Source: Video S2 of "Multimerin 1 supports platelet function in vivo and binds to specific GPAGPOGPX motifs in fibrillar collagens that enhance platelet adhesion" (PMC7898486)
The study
The authors made mice lacking multimerin 1 (Mmrn1), an adhesive protein stored in platelets and endothelial cells, and tested platelet adhesion in living mice and on coated surfaces.

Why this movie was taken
It is one of three intravital movies, one per genotype (Mmrn1-/-, Mmrn1+/-, wild-type). The caption list gives this one as an Mmrn1+/- mouse, with one deleted copy of the gene; the label "2H" in the frames fits a heterozygote, but its meaning is not stated. A mesenteric arteriole was injured with 250 mmol/L ferric chloride. Platelets are labelled with calcein AM and appear bright on grey. Single panel, inverted epifluorescence microscope, x32 objective (0.4 NA), recorded on videotape. The printed minutes, apparently time after injury, run from 4 to 36 min; a running clock is at top left. The film is much shorter than this span, so it is probably cut or sped up. No scale is given.

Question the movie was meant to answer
How do platelets behave in the injured vessel over time, and does any thrombus form, change or block the vessel?

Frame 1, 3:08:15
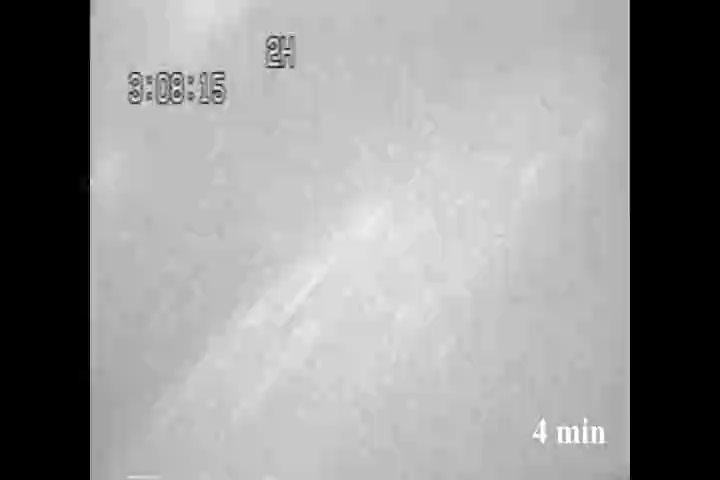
A mesenteric arteriole crosses the field diagonally, and circulating platelets, loaded with calcein AM, report where they gather on its injured wall. Intact endothelium normally keeps platelets from sticking. Ferric chloride injures it by oxidation (PMC4116643). In other work platelets then tether to von Willebrand factor through GPIb, are activated by collagen and thrombin, and bind one another through integrin αIIbβ3, mainly via fibrinogen. Multimerin 1, released from platelet and endothelial stores, binds collagen and, at high shear, von Willebrand factor, and so supports platelet adhesion (PMC5175582). The caption makes this an Mmrn1+/- mouse, but the same recording, with the same clock and the same passing cells, is also supplied as the Mmrn1-/- film, so its genotype is uncertain. The 2H label is on the wild-type film too and does not mark a heterozygote. The test is whether platelets in a mouse probably short of multimerin 1 can build a thrombus that holds and closes the vessel.

At 4 min platelets are more likely passing the wall than piling up on it. Bright lines parallel to the vessel axis, along one wall and inside the lumen, are probably platelets smeared by flow during one exposure, although a few attached ones could add to the line. No discrete thrombus bridges the lumen, so the vessel looks unblocked. One heavily compressed frame cannot prove flow or resolve single platelets.

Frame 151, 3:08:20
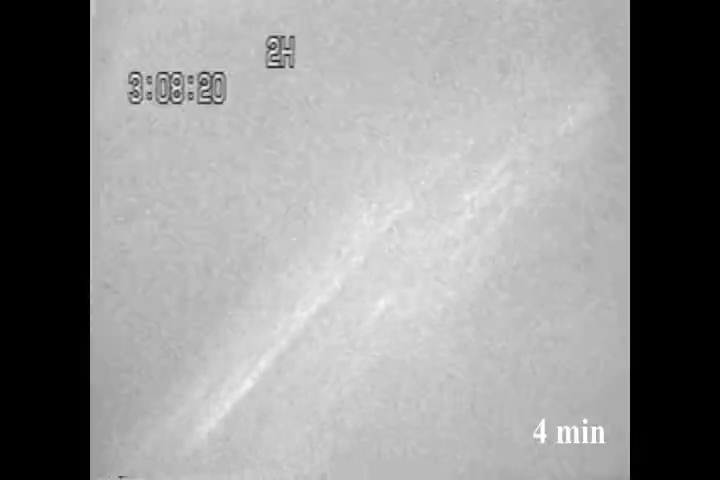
Blood is still flowing fast through this arteriole, and labelled platelets are mostly passing the injured wall rather than accumulating on it. Over five seconds, bright streaks aligned with the vessel axis come and go, some near a wall and others well inside the lumen, and no bright body keeps its place for more than about a quarter of a second. Each streak is probably one or more platelets, or a small aggregate, smeared by motion during a single exposure; the direction of travel cannot be read from streaks alone. The fainter band near one wall recurs but varies, so it may combine marginated platelets, pushed outward by red cells, with a few adherent ones.

No thrombus is visible and the lumen remains open. At such speed, any bonds to exposed von Willebrand factor or collagen would have to form quickly and resist high shear; tethers shorter than an exposure cannot be resolved here.

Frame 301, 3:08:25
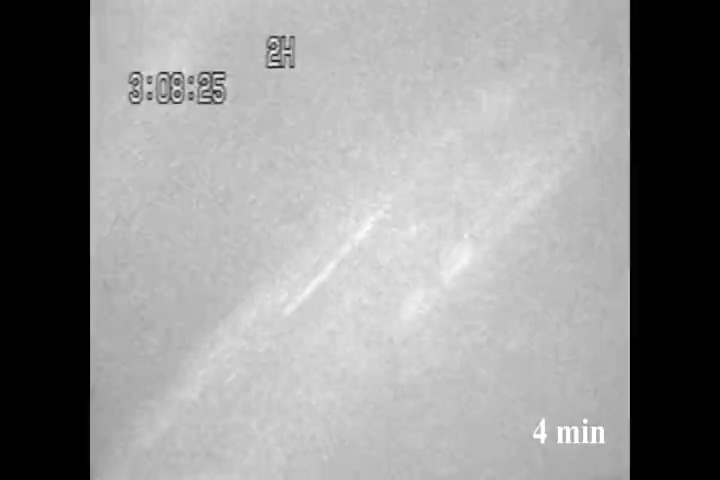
The arteriole stays open and its platelets keep moving past the injured wall, with no stable thrombus after another five seconds. The number of platelets passing fluctuates: at 3:08:22-23 several parallel streaks run along much of the visible vessel, and about a second later only diffuse fluorescence remains. Attached platelets would stay put, so this is traffic rather than accumulation.

The current frame shows one sharp streak near one wall and two short, broad patches toward the other. The patches could be slower platelets or small aggregates near the wall, where drag slows the blood, or simply platelets out of focus. Neither patch was there a second earlier, so lasting attachment cannot be claimed. Small aggregates might have formed and broken off upstream, but no detachment is seen.

This early lack of build-up cannot be blamed on a loss of multimerin 1, because the paper's wild-type film at 4 min also shows mostly streaks and scattered bodies and no bulky thrombus.

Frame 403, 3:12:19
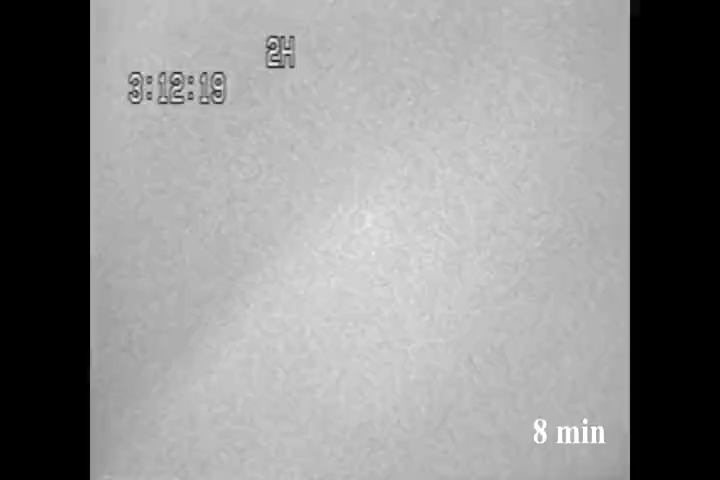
At 8 min the arteriole still lets platelets through, but they now seem to travel partly as aggregates that can catch for an instant. At 3:12:16 a compact, very bright mass, much larger than any single platelet signal, appeared inside the vessel, held the same spot for about a tenth of a second while streaks of fast platelets ran past it, and was gone at the next look. It is probably a platelet clump that tethered briefly and let go, although a labelled white cell, or slow transit through a thin plane of focus, is possible.

By 3:12:19 only diffuse fluorescence remains, probably from platelets that are out of focus or blurred by speed. The faint specks near the middle of the vessel are not attached platelets: they sit at the same place in the image at 4 min too, so they come from the optics. No stable thrombus is visible. In the paper's wild-type film, by contrast, bright platelet masses already cover a long stretch of the vessel at 8 min. If the mass here was platelets, they can bind one another, while lasting anchorage to the wall remains unshown. The film skips nearly four minutes, so thrombi could have formed and detached unseen.

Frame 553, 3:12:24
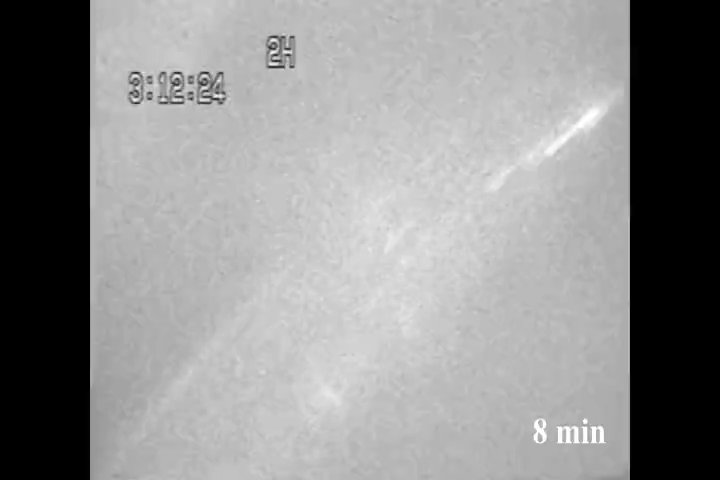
Labelled cells now catch in the injured arteriole for up to about a second while blood keeps flowing past them. A compact bright body arrests at 3:12:20 and stays in view without a break for about 1.3 s, creeping only about its own width along the axis as fast streaks run beside it; it then vanishes in less than a tenth of a second. It is probably a small platelet clump, although a labelled white cell could look the same.

At 3:12:23 a much larger mass appears toward one wall, already at nearly full size, so it was delivered by the blood rather than grown there. It stays fixed for about 0.6 s without enlarging, then is abruptly lost, and by 3:12:24 a faint patch still marks its site, probably residue from a clump that mostly broke away. A second body seen at the end of a thin axial line for one frame is more likely a motion streak than a string of platelets.

This fits platelets binding one another, with bonds to the wall that yield under shear. No clump persists and the vessel stays open, but without the other genotypes this weak hold cannot be tied to Mmrn1.

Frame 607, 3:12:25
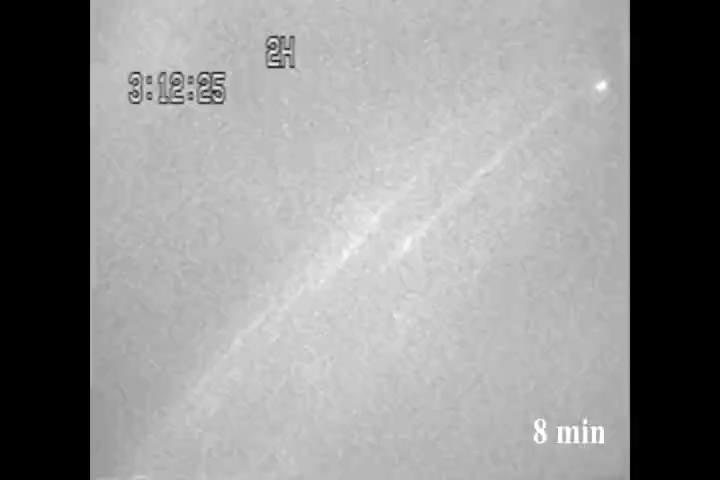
Blood keeps sweeping platelets through the arteriole, and nothing that caught a moment ago has stayed. The faint patch left by the large mass lasted only about 0.4 s after the mass went and was then lost too. Having stayed at the same site while streaks passed, it was probably a remnant of the clump whose bonds to the wall failed slightly later, though out-of-focus cells cannot be excluded. The bright axial streak at 3:12:24 also cleared, and two long, thin, parallel streaks now run along the vessel, one near a wall and one farther into the lumen. Each probably marks platelets covering a long distance during one exposure, so flow is still fast.

At one end of the visible vessel, a compact bright body has just appeared and has kept its place for about a tenth of a second with almost no smear. It could be a small platelet clump or labelled white cell that is slow or briefly tethered. Any bonds to the wall still look too short-lived to seed a lasting thrombus here, and the lumen remains open.

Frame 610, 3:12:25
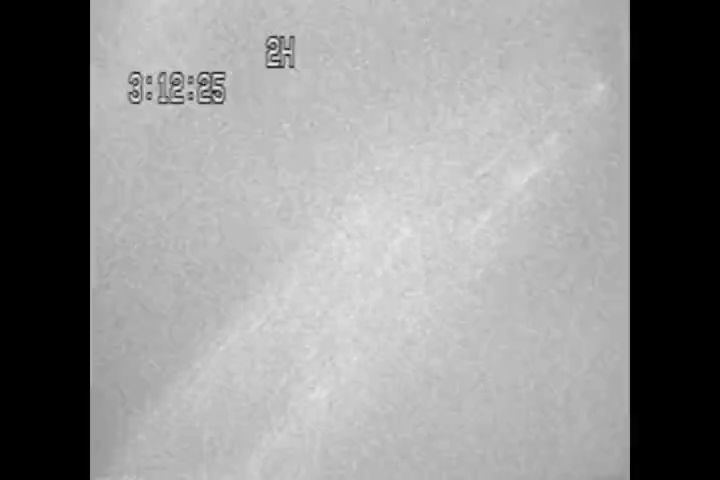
Blood is still carrying platelets through an open arteriole, and less than a second has brought no lasting build-up. Both long streaks are gone, as expected of platelets in fast flow rather than platelets bound to the wall. Diffuse fluorescence now spans most of the vessel's width, probably from many platelets that are out of focus or blurred by speed, and no bright mass blocks it. A shorter, broken streak and a soft patch lie along the wall opposite the earlier near-wall streak. These could be slower platelets near the wall or a few loosely tethered ones, but one sighting cannot distinguish them.

The compact body at the end of the vessel has almost disappeared, leaving a faint spot at its site. It has probably moved on or out of focus; the spot could be a small attached remnant or just a trace left by video compression. Platelets are clearly available here, so what is still missing is attachment that lasts.

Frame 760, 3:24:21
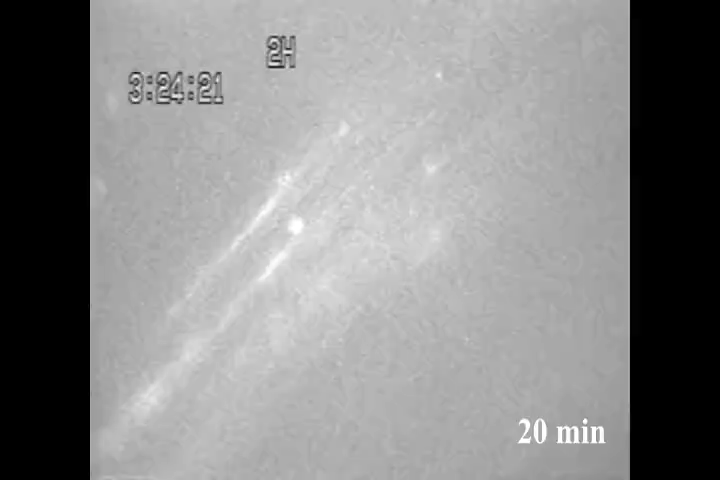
Sixteen minutes after the first view, the injured arteriole still carries fast platelets, but many more bodies now stop in it, and none of them builds a thrombus. Capture itself can be seen: at 3:24:16 and again at 3:24:19 a fast streak ends where, at the next look, a compact body sits still, so it went from fast flow to arrest in less than a tenth of a second. They are probably small platelet clumps or brief tethers, although labelled white cells would look similar.

Most holds last well under a second. A small body caught at 3:24:16 stays for about 1.5 s, and one near a wall has now been in place for about a second. Bodies that shift mostly creep the same way along the axis, away from the end the arriving streaks come from, which gives the direction of flow. In the current frame the round body at the end of a bright streak was already there before the streak appeared, so the streak is passing traffic rather than a trailing string of platelets.

The lumen is open at 20 min. In the paper's wild-type film, large platelet masses still line the vessel at 15 min. The vessel edge lies at a different angle than at 8 min, so part of the increase could come from a changed view. Nearly twelve minutes are skipped, so a thrombus could have formed and embolized unseen.

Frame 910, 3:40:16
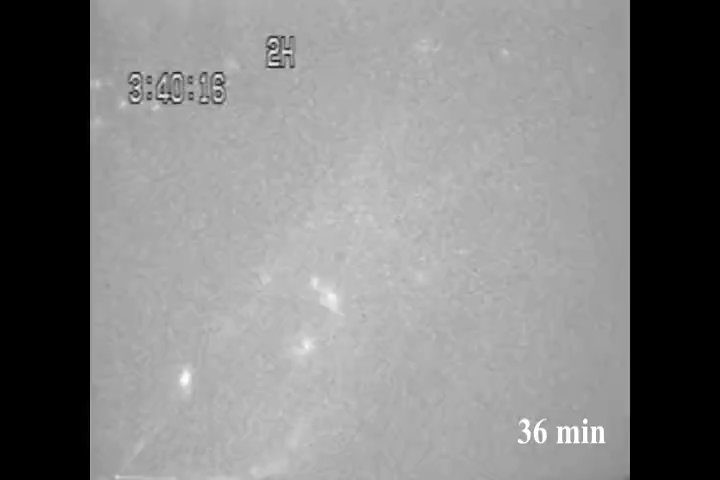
Platelet clumps are still caught and released in this arteriole at 20 min, and by 36 min no lumen-filling thrombus is evident. The densest capture comes at 3:24:22, when three large bodies sit close together inside the vessel with others nearby. They arrive one after another, stay for about half a second at most and are gone within a fraction of a second, so even a group of probable clumps does not knit into a lasting thrombus. At 3:24:23 another large bright mass, probably aggregated platelets, stops among fast axial streaks. It holds for about 1.3 s while creeping roughly its own length downstream, then vanishes between two looks, still compact. A labelled white cell could look the same.

After a gap of nearly sixteen minutes, new compact bodies are present. The largest, lying across the vessel axis, was not there a tenth of a second earlier; its lack of axial smear means it was slow at this moment, whereas a smaller neighbour and one near the wall have already kept their places. A streak ran along the vessel about a tenth of a second before, so blood is still moving. The diffuse fluorescence is weaker, through fewer passing platelets, calcein loss or a changed view. Blockage elsewhere cannot be excluded, and thrombi may have come and gone during the gap.

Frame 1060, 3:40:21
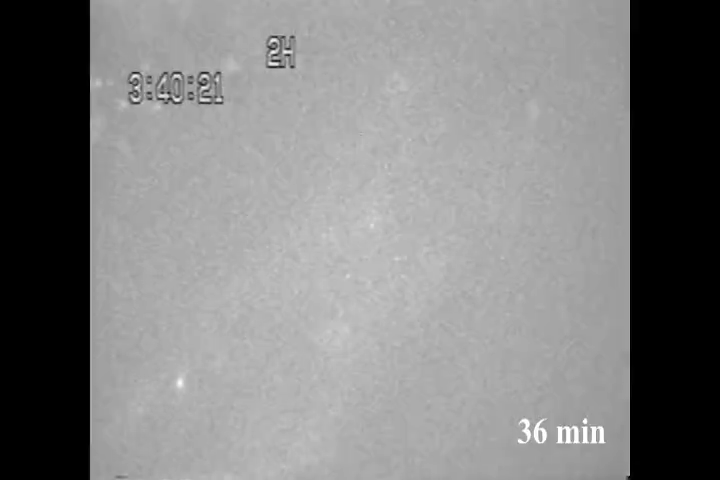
At 36 min at least one labelled body is held in place in the injured arteriole, the first here to persist for a whole five-second view. The small bright body near one wall creeps slightly downstream in the first second, then keeps its position through 3:40:21 while its neighbours come and go, none of them holding for as long as a second. It is probably a few platelets or a small clump anchored firmly enough to resist shear, although an adherent white cell or a cell just outside the vessel would look similar. It gathers no visible new platelets and becomes somewhat smaller and dimmer, through platelet loss, calcein fading or focus drift.

The large mass lying across the axis was gone within about a tenth of a second, so it was a passing clump or the briefest of tethers. Long axial streaks cross the vessel from 3:40:16 onward, which shows that flow is still fast. An attachment lasting seconds is thus possible in this mouse, but it is not seeding a growing thrombus during this view, and the lumen appears open.

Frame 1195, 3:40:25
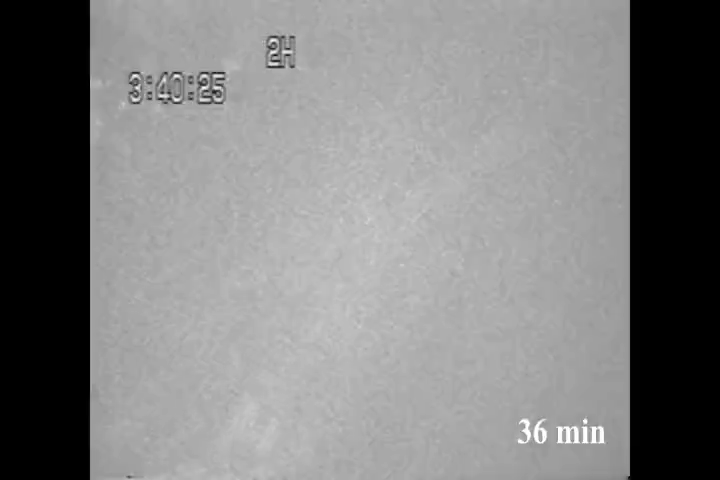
The clump that had held to the arteriole wall has now let go, so even the firmest attachment seen here ended after at least 7.8 s, counting from the start of this view, when it was already in place. The small body keeps its place into 3:40:23, then slips a short way downstream and dims over roughly the last tenth of a second before it is gone by 3:40:24. That slide suggests its bonds to the wall failed under shear. Fast streaks swept past and over the body just before, but the film cannot show that they dislodged it. Stationary specks outside the vessel remain where they were, which makes a shifted view unlikely; a small focus change could have added to the dimming.

Capture goes on elsewhere. At 3:40:23 a larger round body lies among axial streaks and a second small one sits toward the opposite wall, and neither stays. At 3:40:24 another bright body holds for about 0.7 s while creeping downstream, and it too is gone by the end. A broad streak at 3:40:25 shows that platelets are still flowing fast. Platelet supply continues while adhesion stays reversible, and no thrombus or blockage is visible in this stretch at 36 min.

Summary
An injured arteriole stops attracting only passing platelets when von Willebrand factor and collagen capture them, activation strengthens their hold, and αIIbβ3 links them to one another. Multimerin 1 supports adhesion to such surfaces (PMC5175582). In this arteriole capture happened but was weak and reversible in every clip. At 4 min, calcein-loaded platelets streaked past in fast flow, and no bright body held for more than about a quarter of a second. At 8 min, probable platelet clumps caught among the streaks: one held for about 1.3 s (3:12:20-21), and a large mass arrived at nearly full size, held for 0.6 s without growing and was lost, leaving a remnant for about 0.4 s (3:12:23-24). At 20 min many more bodies stopped, some straight out of fast flow, for up to about 1.8 s. A group of large ones at 3:24:22 dispersed within a fraction of a second. At 36 min one small body held near the wall for at least 7.8 s, then slipped downstream, dimmed and was gone by 3:40:24. Fast streaks continued in every clip. Bonds to the wall therefore probably failed before clumps could grow, although white cells could account for some bodies.

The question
Partly answered. In the clips shown, platelets pass quickly, and probable small aggregates catch for tenths of a second to seconds, creep downstream and leave. No stable or growing thrombus forms, and this stretch is not blocked at 4, 8, 20 or 36 min. The best evidence is the continuing axial streaks (3:12:25, 3:40:16) and the short holds. The paper's wild-type film differs sharply: it also has no bulky thrombus at 4 min, but bright masses cover a long stretch of the vessel at 8 min, and large thrombus is present at 10 and 15 min. That fits a defect in stable adhesion when multimerin 1 is reduced or absent, but it compares one vessel with one vessel. The genotype is also unsettled, because the same recording is supplied both as the Mmrn1+/- and as the Mmrn1-/- film; this movie therefore cannot show what losing one copy does, or be compared with that film as a second animal. The long gaps could hide thrombi that formed and embolized, and blockage outside the view cannot be excluded.

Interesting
First, compact bodies look larger than single platelets and are far more frequent at 20 and 36 min (about 2 to 4 per frame) than at 4 and 8 min (0.5 or fewer). They could be platelet aggregates, labelled white cells or mixed clumps, and the vessel edge lies at a different angle from 20 min, so a changed view may contribute. I am moderately confident that they are multicellular or white cells. Labelling platelets with anti-GPIbβ and neutrophils with anti-Ly6G would separate these.

Second, one small body stayed near the wall for at least 7.8 s without visibly recruiting platelets, and let go just after fast streaks swept past it. It may have tethered without enough activation to recruit others, or been a white cell; confidence is low. Faster imaging with a calcium reporter and an activated-αIIbβ3 antibody, comparing genotypes at measured shear, would test this.

Third, bright specks outside the arteriole stay fixed from 3:40:16 to 3:40:25 and are not evident at 8 min. They could be calcein-positive cells in tissue or a neighbouring vessel, possibly through leakage, though a changed view or focus is at least as plausible; confidence is low. Continuous imaging with a vessel-wall label and a fluorescent dextran would tell.

